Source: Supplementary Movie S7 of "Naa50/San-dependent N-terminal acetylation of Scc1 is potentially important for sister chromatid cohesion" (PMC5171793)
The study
The authors use RNAi in Drosophila wings and cultured Drosophila S2 cells, plus biochemistry, to ask what the N-terminal acetyltransferase Naa50/San does in mitosis. In S2 cells they deplete San, the acetyltransferase Deco, or both, and film living cells.

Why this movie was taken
It is the control for the 72-hour depletion series. S2 cells stably expressing GFP-Histone H2B (chromatin, green) and α-Tubulin-mCherry (microtubules, red) were filmed 72 h after control dsRNA; the methods say the control dsRNA targets GFP, at double amount to match the co-depletion. Three panels: two greyscale single channels and a colour merge. Judging by the merge, left is tubulin and middle is histone; the panels are not labelled. Maximum projections of 5 planes 0.8 µm apart, one every 30 s. The printed clock runs from 00:00:00 to 03:20:00 (read as h:min:s, which fits 401 frames), although the methods state 2 h of filming. No scale bar is visible in the frames seen.

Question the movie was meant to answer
How do the chromatin and microtubules of a control-treated cell behave over the recording?

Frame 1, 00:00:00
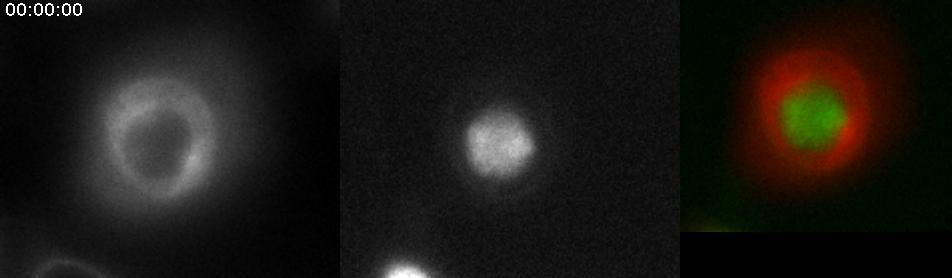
This is a cultured Drosophila S2 cell carrying GFP-Histone H2B on its chromatin and α-Tubulin-mCherry in its microtubules. In a normal division, chromosomes condense, the nuclear envelope opens up and microtubules build a bipolar spindle that captures sister kinetochores. Cohesin rings hold the sisters together against spindle pull until every chromosome is attached, and then separase cuts cohesin and the sisters part. From other work, Deco acetylates the cohesin subunit Smc3 to establish cohesion, and San is also needed for cohesion. Depleting them could therefore let sisters separate early, and this control sets the normal sequence and timing for comparison.

The cell has not entered visible mitosis. Its nucleus still keeps tubulin out, seen as a dark hole within a tubulin ring, so the nuclear barrier is probably intact. H2B fills that space as one rounded mass with slightly brighter patches, probably denser heterochromatin, and no separate chromosomes can be made out. Tubulin is brighter at the lower right flank of the nucleus and more weakly on the opposite side. These could be centrosomal arrays before division, but no clear asters show, so late G2 or very early prophase is only a guess. Because the control dsRNA targets GFP, H2B brightness, which is higher in the neighbour, should not be read as chromatin amount.

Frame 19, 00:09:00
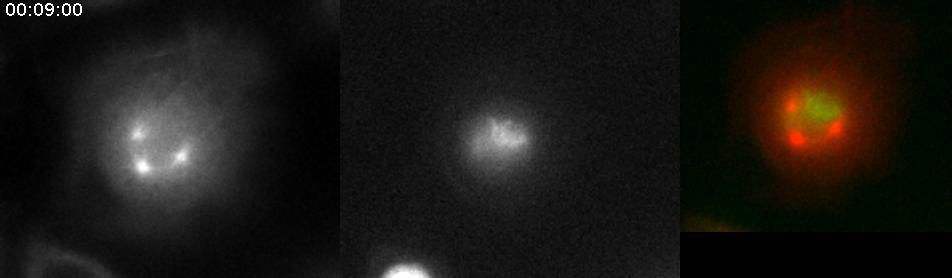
The cell has entered mitosis and is starting to build its spindle, from three microtubule foci instead of two. One focus sharpens beside the nucleus by 00:01:30. Two weaker ones follow by about 00:04:30, and the nuclear outline is dented beside them, probably by microtubules and motors acting on the envelope. Between 00:04:30 and 00:06:00 tubulin floods the nuclear space, so the nuclear barrier has opened to it. In other Drosophila cells, envelope remnants persist around the spindle. The three foci then brighten, as expected if mitotic kinases are raising nucleation, and a tubulin bridge joins two of them by 00:09:00.

H2B draws into a smaller, lumpy mass lying away from that bridge, consistent with condensed chromosomes in prometaphase, not yet aligned. The start therefore fits late G2 or prophase. Extra centrosomes are common in S2 cells and often cluster into two poles, so three foci need not reflect the dsRNA, but without a centrosome marker their identity is a guess.

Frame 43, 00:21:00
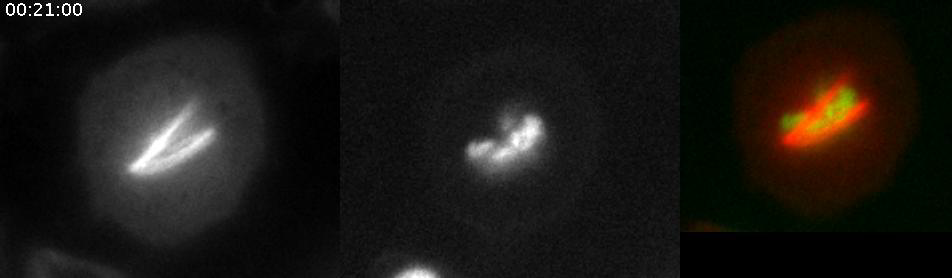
The cell stays in prometaphase and reorganises its three foci into a nearly bipolar, V-shaped spindle. The foci first draw together around the chromosomes until about 00:13:00. The array stays compact until about 00:17:00, then lengthens quickly, with the lower bundle roughly doubling by 00:21:00. Two thick bundles now share one sharp pole and splay at the other end, where the third focus has probably swung across. Kinesin-5 (Klp61F) sliding probably drives the lengthening and kinesin-14 (Ncd) the pole focusing, though tilting into the imaging plane could add apparent length.

H2B compacts into sharper clumps. Most chromosomes lie between the arms, but a smaller clump sits outside them near the shared pole, probably not yet bi-oriented. The groups are unequal and remain joined by chromatin, so this is not anaphase; whether individual sisters still cohere cannot be resolved. The cell also loses its extension and becomes rounder, consistent with mitotic rounding.

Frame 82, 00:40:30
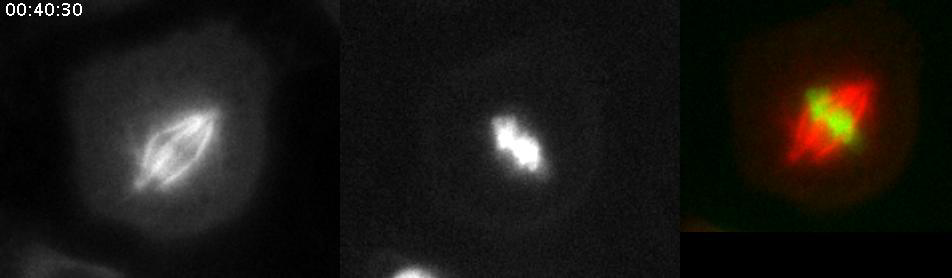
The cell completes congression and reaches metaphase, about 31 min after tubulin entered the nucleus. The splayed arms of the V converge by 00:24:00 into a fusiform, bipolar spindle, supporting clustering of the three foci into two poles. Several distinct bundles, probably kinetochore fibres, then run from the poles toward the chromosomes.

The clump near the formerly shared pole joins the main mass by about 00:27:30. A second protruding piece, toward the opposite pole, is drawn in between 00:31:00 and 00:37:00, leaving one compact bar across the spindle axis. Kinesins on chromosome arms and kinetochore fibre dynamics probably drive this alignment. The single plate fits sisters still held by cohesin against bipolar pull, though individual sisters are unresolved.

The formerly shared pole loosens: a side bundle flares from it around 00:34:00–00:37:00, and it still ends in several tips, perhaps because clustered centrosomes are imperfectly held together. No anaphase is visible, so the checkpoint may still be active.

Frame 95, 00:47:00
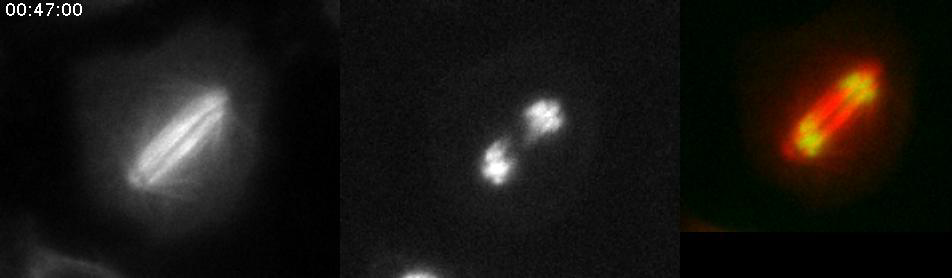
The cell enters anaphase and its sister chromatids part, about 39 min after tubulin entered the nucleus and 7–8 min after the plate became compact. The plate holds through 00:44:00, broadens along the spindle axis by 00:45:00, and opens by 00:46:00 into two groups still linked at the sides by trailing chromatin. By 00:47:00 two masses sit near opposite poles, with only a faint tail between them, probably lagging arms. This near-synchronous split fits checkpoint silencing, APC/C activation and separase cutting cohesin, and supports cohesion having held until then.

The chromosomes approach the poles while the spindle lengthens only modestly, so this is mainly anaphase A, probably driven by kinetochore fibre depolymerisation at both ends. Straight bundles remain between the masses, probably interpolar microtubules whose sliding begins anaphase B. The loose pole tightens, and fine astral fibres emerge toward the cortex by 00:46:00–00:47:00, as expected if Cdk1 activity is falling. No cleavage furrow is visible.

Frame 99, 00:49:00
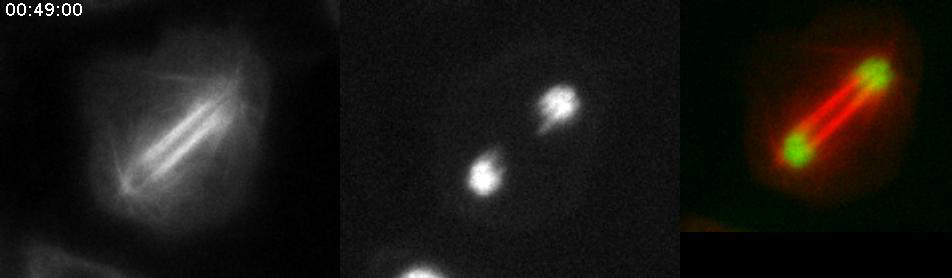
The cell moves from mainly anaphase A into anaphase B. The centres of the two H2B masses end roughly 60% farther apart, while the spindle lengthens by nearly a fifth. Spindle elongation therefore now accounts for about half or more of the separation, and the rest comes from the masses still closing on their poles. Tubulin supports this: signal beside the poles fades, probably as kinetochore fibres shorten, while straight bundles persist between the masses. Klp61F probably slides these interpolar microtubules apart once poleward flux is suppressed, as in fly embryos.

The astral fibres lengthen, and by 00:49:00 some reach well toward the cortex. They could pull on the poles and help position the cleavage furrow, but no furrow is visible yet.

Each H2B mass becomes rounder and more compact. One still trails a short, blunt arm and the other a fainter one, but no chromatin bridges the gap. These look like long arms following their kinetochores, and sister resolution appears complete at this resolution.

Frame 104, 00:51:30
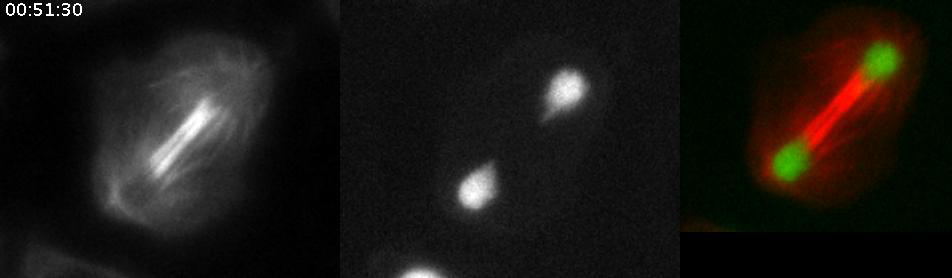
The cell is now in anaphase B proper and is turning its spindle into a central spindle. The H2B masses move nearly 30% farther apart, fairly steadily, but no longer close on their poles; at the sharper pole the gap even widens slightly. Spindle elongation therefore now carries most of the separation, probably by midzone sliding, with possible astral pull as that pole nears the cortex.

Tubulin fades from the pole-proximal ends of the main bundles, leaving a shorter, brighter pair between the masses that draw closer together. This fits kinetochore fibre loss plus bundling of antiparallel overlaps, in which Feo (the fly PRC1) and centralspindlin are known to act. Curved fibres lengthen along the cell's flanks, and the cell elongates along the spindle axis, but no clear furrow has formed.

The chromatin masses become smoother and slightly dimmer, perhaps from early decondensation, though focus could contribute. Their trailing arms shorten or merge into teardrop tips, still without a bridge, supporting complete sister resolution.

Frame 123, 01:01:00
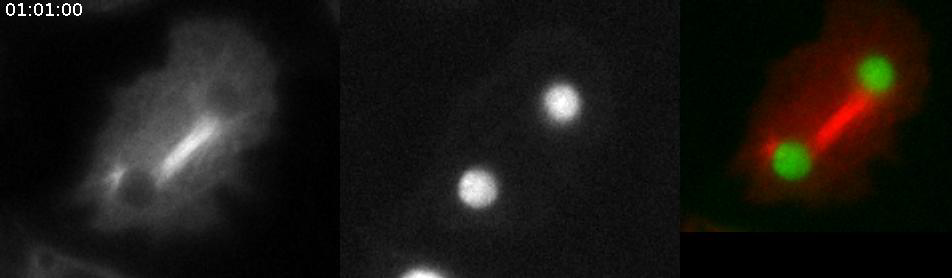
The cell passes from anaphase B into telophase and starts rebuilding two nuclei, but cytokinesis lags behind. The H2B masses reach their greatest separation around 00:53:30 and hold it until about 00:57:00. Their trailing tips are drawn in, and both become smooth spheres by 00:58:00. Tubulin is already reduced at one mass from about 00:52:00; this space becomes darker and sharp-edged by 00:56:00, and the other follows by 01:01:00. Dense chromatin may exclude tubulin first, with envelopes probably sealing later. No chromatin bridge or fragment remains between them.

The paired bundles merge into one compact central spindle by about 00:54:30, while astral fibres fade into a diffuse network. One small microtubule focus persists outside a nucleus, probably a centrosome.

The cell spreads again with ragged, lamella-like edges, suggesting mitotic rounding is being lost. Its equator narrows by roughly a quarter from 00:52:00, on both flanks, with a notch near the equator on one. This could be a weak, broad furrow or uneven spreading, but it does not pinch the central spindle into a midbody. The nuclei meanwhile drift back together by about 15%. Cytokinesis may be delayed or failing, though an out-of-plane furrow could be missed.

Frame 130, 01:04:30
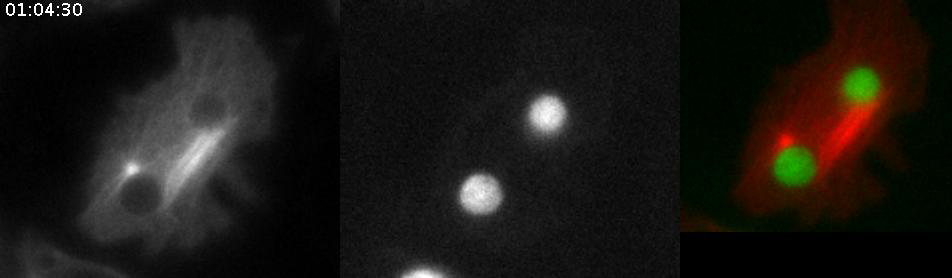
The cell moves further into a telophase-to-interphase state with both nuclei still in what looks like one cytoplasm. The nuclei stay round and exclude tubulin more clearly, and the one beside the microtubule focus widens by roughly a tenth. This fits sealed envelopes importing protein while chromatin decondenses. The nuclei also approach each other by about another 13%, which would fit delayed or failing cytokinesis but does not establish it.

The central spindle loosens instead of compacting into a midbody: its single bundle frays into several parallel strands that shift to one side and extend alongside the nuclei. Without a ring to pinch it, antiparallel bundling is probably weakening. The equator narrows by about another tenth. The notch on the midzone side deepens and the opposite flank also draws in slightly, so a shallow furrow and a gap between lamellae both remain possible.

The presumed centrosome brightens and swings around its nucleus from the pole side to the flank, with fibres extending from it. Finer microtubules spread through the cytoplasm, suggesting an interphase array is forming.

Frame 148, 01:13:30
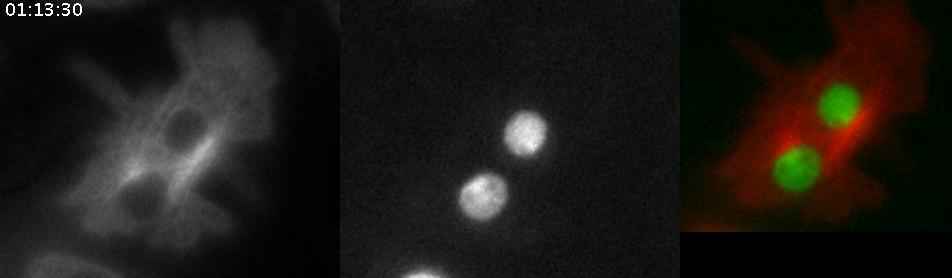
The cell draws its two nuclei together inside what still looks like shared cytoplasm, while the narrowing of its waist stalls, which makes delayed or failed cytokinesis more likely. The equator shrinks to about 60% of its anaphase width by 01:10:00 and then stops, far from a thin bridge. In another control film of this study, a dividing cell pinches to a narrow tubulin bridge within about 20 min of anaphase.

The nuclei's centres come nearly 30% closer, mostly by about 01:10:30, after which the distance holds. The farther nucleus does most of the travelling and turns briefly oval on the way, while its partner stays nearly still. Dynein on the envelope probably pulls it along microtubules toward the presumed centrosome, which now lies between the nuclei, though recoil of the failing midzone could contribute.

Both nuclei widen by roughly a tenth or more and their H2B becomes patchier, as expected from continued import, decondensation and perhaps nucleolar reassembly. The travelling nucleus also comes into focus, so part of its apparent growth is uncertain.

The central spindle remnant shortens and dims beside that nucleus without forming a midbody, and the centrosomal focus fades into fibres spanning between the nuclei. The cell spreads further, extending a thin protrusion and separate lobes. The gap in its margin now looks more like space between lobes than a furrow.

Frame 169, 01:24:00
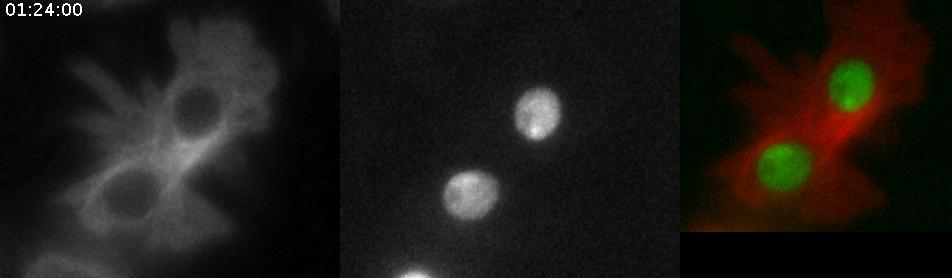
The cell reverses its nuclear movement: the two nuclei move apart fairly steadily, ending with their centres about 35–40% farther from each other. Motors on growing interphase microtubules, or traction from the spreading lobes, could drive this. The earlier approach was therefore temporary and is weaker evidence for failed cytokinesis than I suggested, since daughters that have divided can also show such movements. A cleft persists on one flank, but no complete boundary or compact midbody is visible, so division remains unresolved.

Both nuclei enlarge in projected area by roughly a fifth and become more oval, consistent with continued import and decondensation in early G1, though flattening could contribute. Their H2B evens out around bright patches, including a focus facing the other nucleus, probably clustered heterochromatin, and a darker region that may be a re-forming nucleolus.

The offset midzone remnant gives way to a diffuse microtubule band between the nuclei. The perinuclear focus flares around 01:17:00 and is lost by 01:19:00, perhaps leaving focus or losing nucleating activity.

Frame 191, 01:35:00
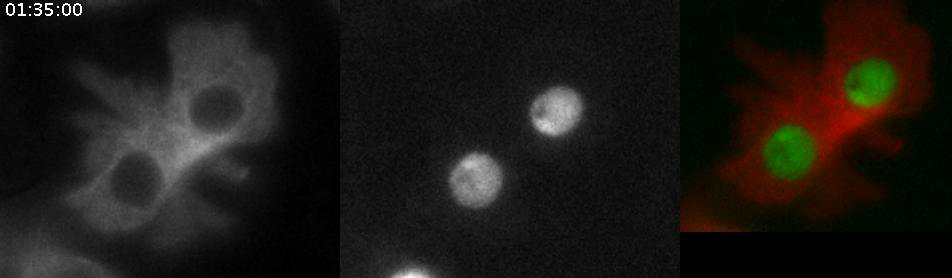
The two nuclei settle further into interphase, without lasting movement or visible cytokinesis. They drift about 10% farther apart by 01:26:00, stay there with small fluctuations until about 01:31:30, then return to nearly their starting spacing. The steady separation of the last interval has therefore stopped, probably because opposing motor and cytoskeletal forces are roughly balanced.

H2B now leaves a clearer dark pocket beside its bright patch in one nucleus, sharpest from 01:31:30, and a fainter one in the other. This strengthens the guess of re-forming nucleoli next to heterochromatin, since fly rDNA lies in heterochromatin. The patch also shifts around that nucleus, suggesting slight rotation. Both nuclei become rounder but grow little.

Microtubules between the nuclei sharpen into a bundle near the cleft, then spread into a broader band. A small protrusion appears beside the cleft by 01:31:30, and the neighbouring lobe fades or thins. The cytoplasm still looks continuous about 49 min after anaphase began, so a binucleate outcome is becoming more likely, though a hidden boundary cannot be excluded.

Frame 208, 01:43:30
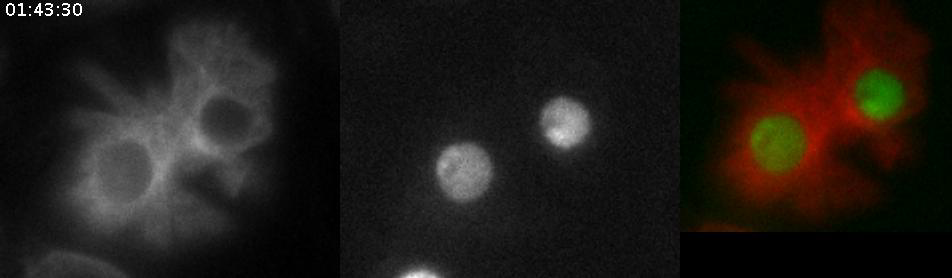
The two nuclei stay in interphase but reposition: their centres end only about 5–7% farther apart, while the line joining them turns by roughly 15° as one moves outward and the other toward the cleft side. Motors or uneven lobe remodelling could drive this.

The bright H2B patches shift modestly along the nuclear margins, again suggesting slight nuclear rotation, and darker pockets persist beside them, supporting the nucleolus guess. One nucleus widens by about 7% and dims, mostly before 01:42:30, while the other grows no further. Continued decondensation could explain the first, though focus may contribute.

Over that nucleus alone, tubulin signal more than doubles within the last minute, by 01:43:30, and its sharp tubulin-free space turns hazy together with the flank around it. Microtubule growth or cell retraction would hardly veil one nucleus so fast, so a blurred body passing above or below the imaged planes is more likely. Whether the cell's own margin also draws in there cannot be judged through the haze. The microtubule bundle along the cleft is strong until about 01:40:30, then weakens. The cytoplasm between the nuclei looks somewhat narrower, but tubulin still spans it without a visible midbody or boundary. Binucleation therefore remains likely but unproven.

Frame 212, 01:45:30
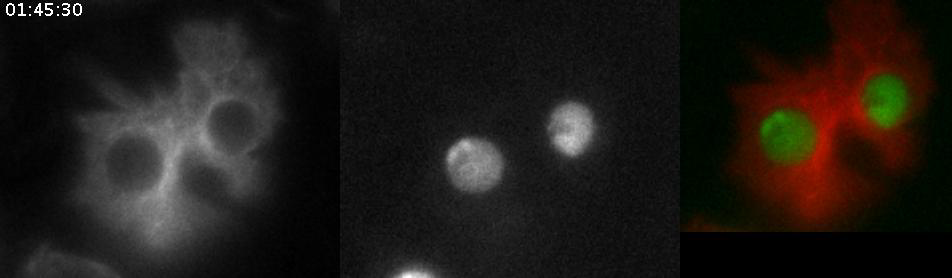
The cell's two interphase nuclei move back about 8–9% closer together, undoing the last small separation, while a blurred body drifts past one flank. The nucleus on that flank travels farther, moving inward, while its partner moves less and becomes oval by 01:45:30. Microtubule motors or cortical remodelling could drive this, with the partner squeezed or tilted.

The tubulin haze slides off that nucleus and by 01:44:30–01:45:30 collects over the side of the cell below both nuclei. It brings a diffuse H2B glow with it that the cell's other lobes lack, although they are nearly as bright in tubulin. It is therefore probably a loosely attached cell outside the imaged planes, and not cytoplasm flowing between lobes. As the haze clears, the nucleus's H2B patch and adjoining dark pocket sharpen within two minutes, so its hazy look reflected that overlap more than decondensation.

A microtubule bundle running from between the nuclei along the cleft becomes prominent, although haze adds to the brightness at its outer end. The lobe across the cleft also fills out, making the cleft look more like a gap between lobes. No midbody or boundary appears, so binucleation remains likely but unproven.

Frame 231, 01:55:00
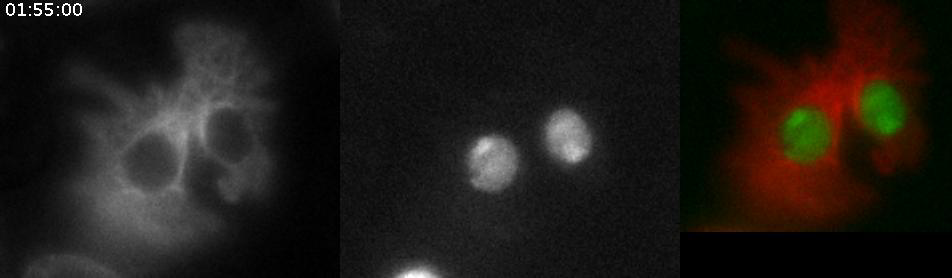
The cell pulls its two interphase nuclei together again, bringing their centres about 20% closer. Almost all of this happens between 01:48:30 and 01:53:30, and then the spacing holds. The nucleus on the hazy flank does most of the travelling and ends slightly narrower, while its partner moves much less. Dynein on the envelope could pull it along the cleft-side microtubules, though cytoplasm pushing from behind is also possible.

Those microtubules stay along the nucleus's leading face but thin from a broad bundle into a fine strand. S2 cells lack an apical–basal axis, so nuclear position here reflects only local forces and adhesion. The bright tubulin beside the nuclei peaks around 01:48:30–01:50:00, then spreads and dims. A separate blurred H2B glow stays with it, so it is probably the drifting cell moving in and out of focus and not this cell's lobe thickening and flattening.

The lobe across the cleft retracts into a small knob from 01:52:00, opening the cleft outward, which supports a lobe gap. The cleft also reaches farther between the nuclei, but tubulin still joins their far sides without a midbody, so binucleation remains likely but unproven.

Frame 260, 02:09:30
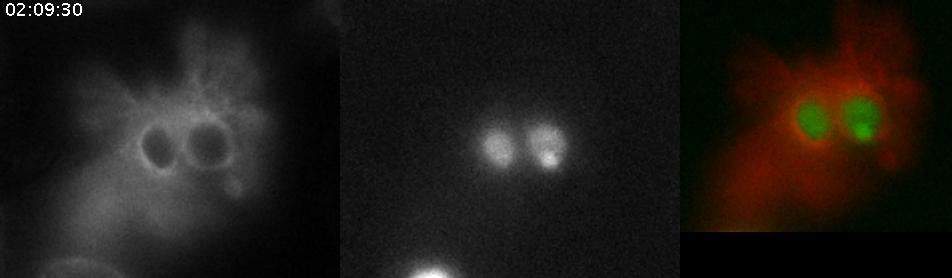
The cell draws its two interphase nuclei almost side by side, bringing their centres about 40% closer. A quick step by 01:57:30 is followed by a pause until about 02:02:00, then a slower approach. The partner that barely moved before now does most of the travelling. Dynein or cortical contraction could drive this; tubulin first forms a dense band between the nuclei, then tighter rims around them.

The cleft between the nuclei closes and tubulin-rich cytoplasm fills it, while the outer lobe shrinks to a knob. This strengthens the lobe-gap reading and makes binucleation likelier, though overlapping daughters could look similar.

Both nuclei narrow in projection from about 02:02:00, one losing roughly half its area. They may be rounding or rising as the cell thickens, but the softened chromatin edges and microtubules suggest they are also leaving focus, so true shrinkage is unproven. One heterochromatin patch fades, while the other stays distinct at its nuclear margin. No chromosome condensation is visible, so nothing suggests another mitosis.

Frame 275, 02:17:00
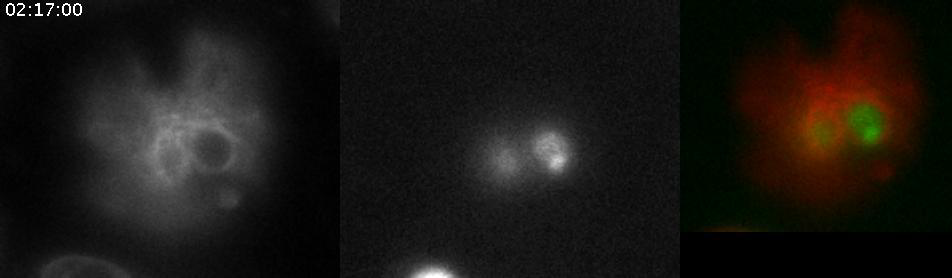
The cell holds two interphase nuclei that now seem to lie at different heights. The blurred extension beside one nucleus swings below the cell by 02:10:30 and is gone by 02:12:00, uncovering lobed margins beneath. It is probably the drifting out-of-focus cell again and not a long lobe retracting. The cell's own edges then blur, so it may be rounding or thickening, which could lift one nucleus out of the imaged planes.

That nucleus's H2B dims and blurs steadily while its partner stays brighter and sharper, so bleaching or histone loss is unlikely. Its tubulin-free space narrows and turns hazy under a finer microtubule mesh, but the surrounding rim persists and no chromosomes condense, arguing against envelope breakdown. This supports the earlier focus explanation over true shrinkage. The centres of their H2B stay within a few percent of the same spacing, so the earlier approach has stopped.

The partner's H2B becomes more mottled, with a dark pocket beside its heterochromatin patch, again consistent with a nucleolus. Microtubules span both nuclei without a visible boundary, but a height difference makes overlapping daughters harder to exclude, so binucleation remains likely but unproven.

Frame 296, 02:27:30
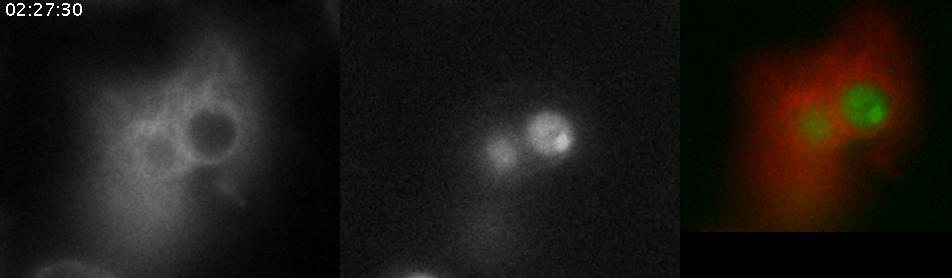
The cell keeps two interphase nuclei, and both partly recover from the narrowing and blurring of the last intervals. The sharper nucleus widens by about 20%, mostly by 02:24:00. The dim one regains a more compact H2B outline from about 02:20:30, though it stays softer than its partner. Recovery this quick, without chromosome condensation, fits the cell flattening again and returning its nuclei toward focus, and weakens true shrinkage further. The nuclei also move slightly apart, and the heterochromatin patch shifts a little around its nuclear margin, suggesting modest rotation.

A blurred body carrying both H2B and tubulin drifts in beside the cell from about 02:24:00 and overlaps its flank by 02:27:30. It is probably a loosely attached S2 cell above the imaged planes, so the tubulin brightening there is not evidence of new microtubules or a third nucleus in this cell.

The notch between two lobes grows shallower and the small knob thins to a faint tip, consistent with continued edge remodelling. No midbody or boundary appears, leaving binucleation likely but unproven.

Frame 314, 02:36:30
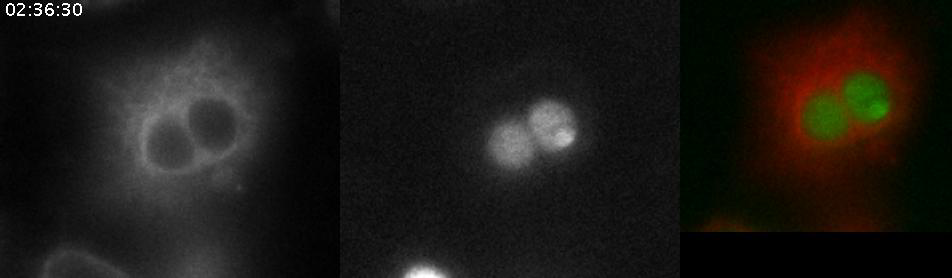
The cell brings its dim nucleus back level with its partner. That nucleus widens steadily in projection, its H2B brightens and its tubulin-free space becomes dark and sharp-edged, until by 02:36:30 the two look nearly equal in size and clarity. So complete a recovery, with no condensation, indicates that the earlier narrowing and blurring mostly reflected lost focus, probably because the cell had thickened.

The nuclei also come about 10–15% closer, gradually from about 02:32:00, and now almost touch. A thin tubulin layer separates them, and one bright perinuclear rim surrounds the pair, with fine microtubules spreading into the cytoplasm. Dynein or perinuclear microtubule crowding could hold them together. Because they now share a focal level without a visible boundary or midbody, overlapping daughters become less likely and binucleation likelier, though still unproven.

The drifting body briefly resolves into a nucleus excluding tubulin at 02:29:00, supporting a separate cell. It then blurs, and the tubulin haze beside this cell clears by 02:36:30, probably as that cell moves away.

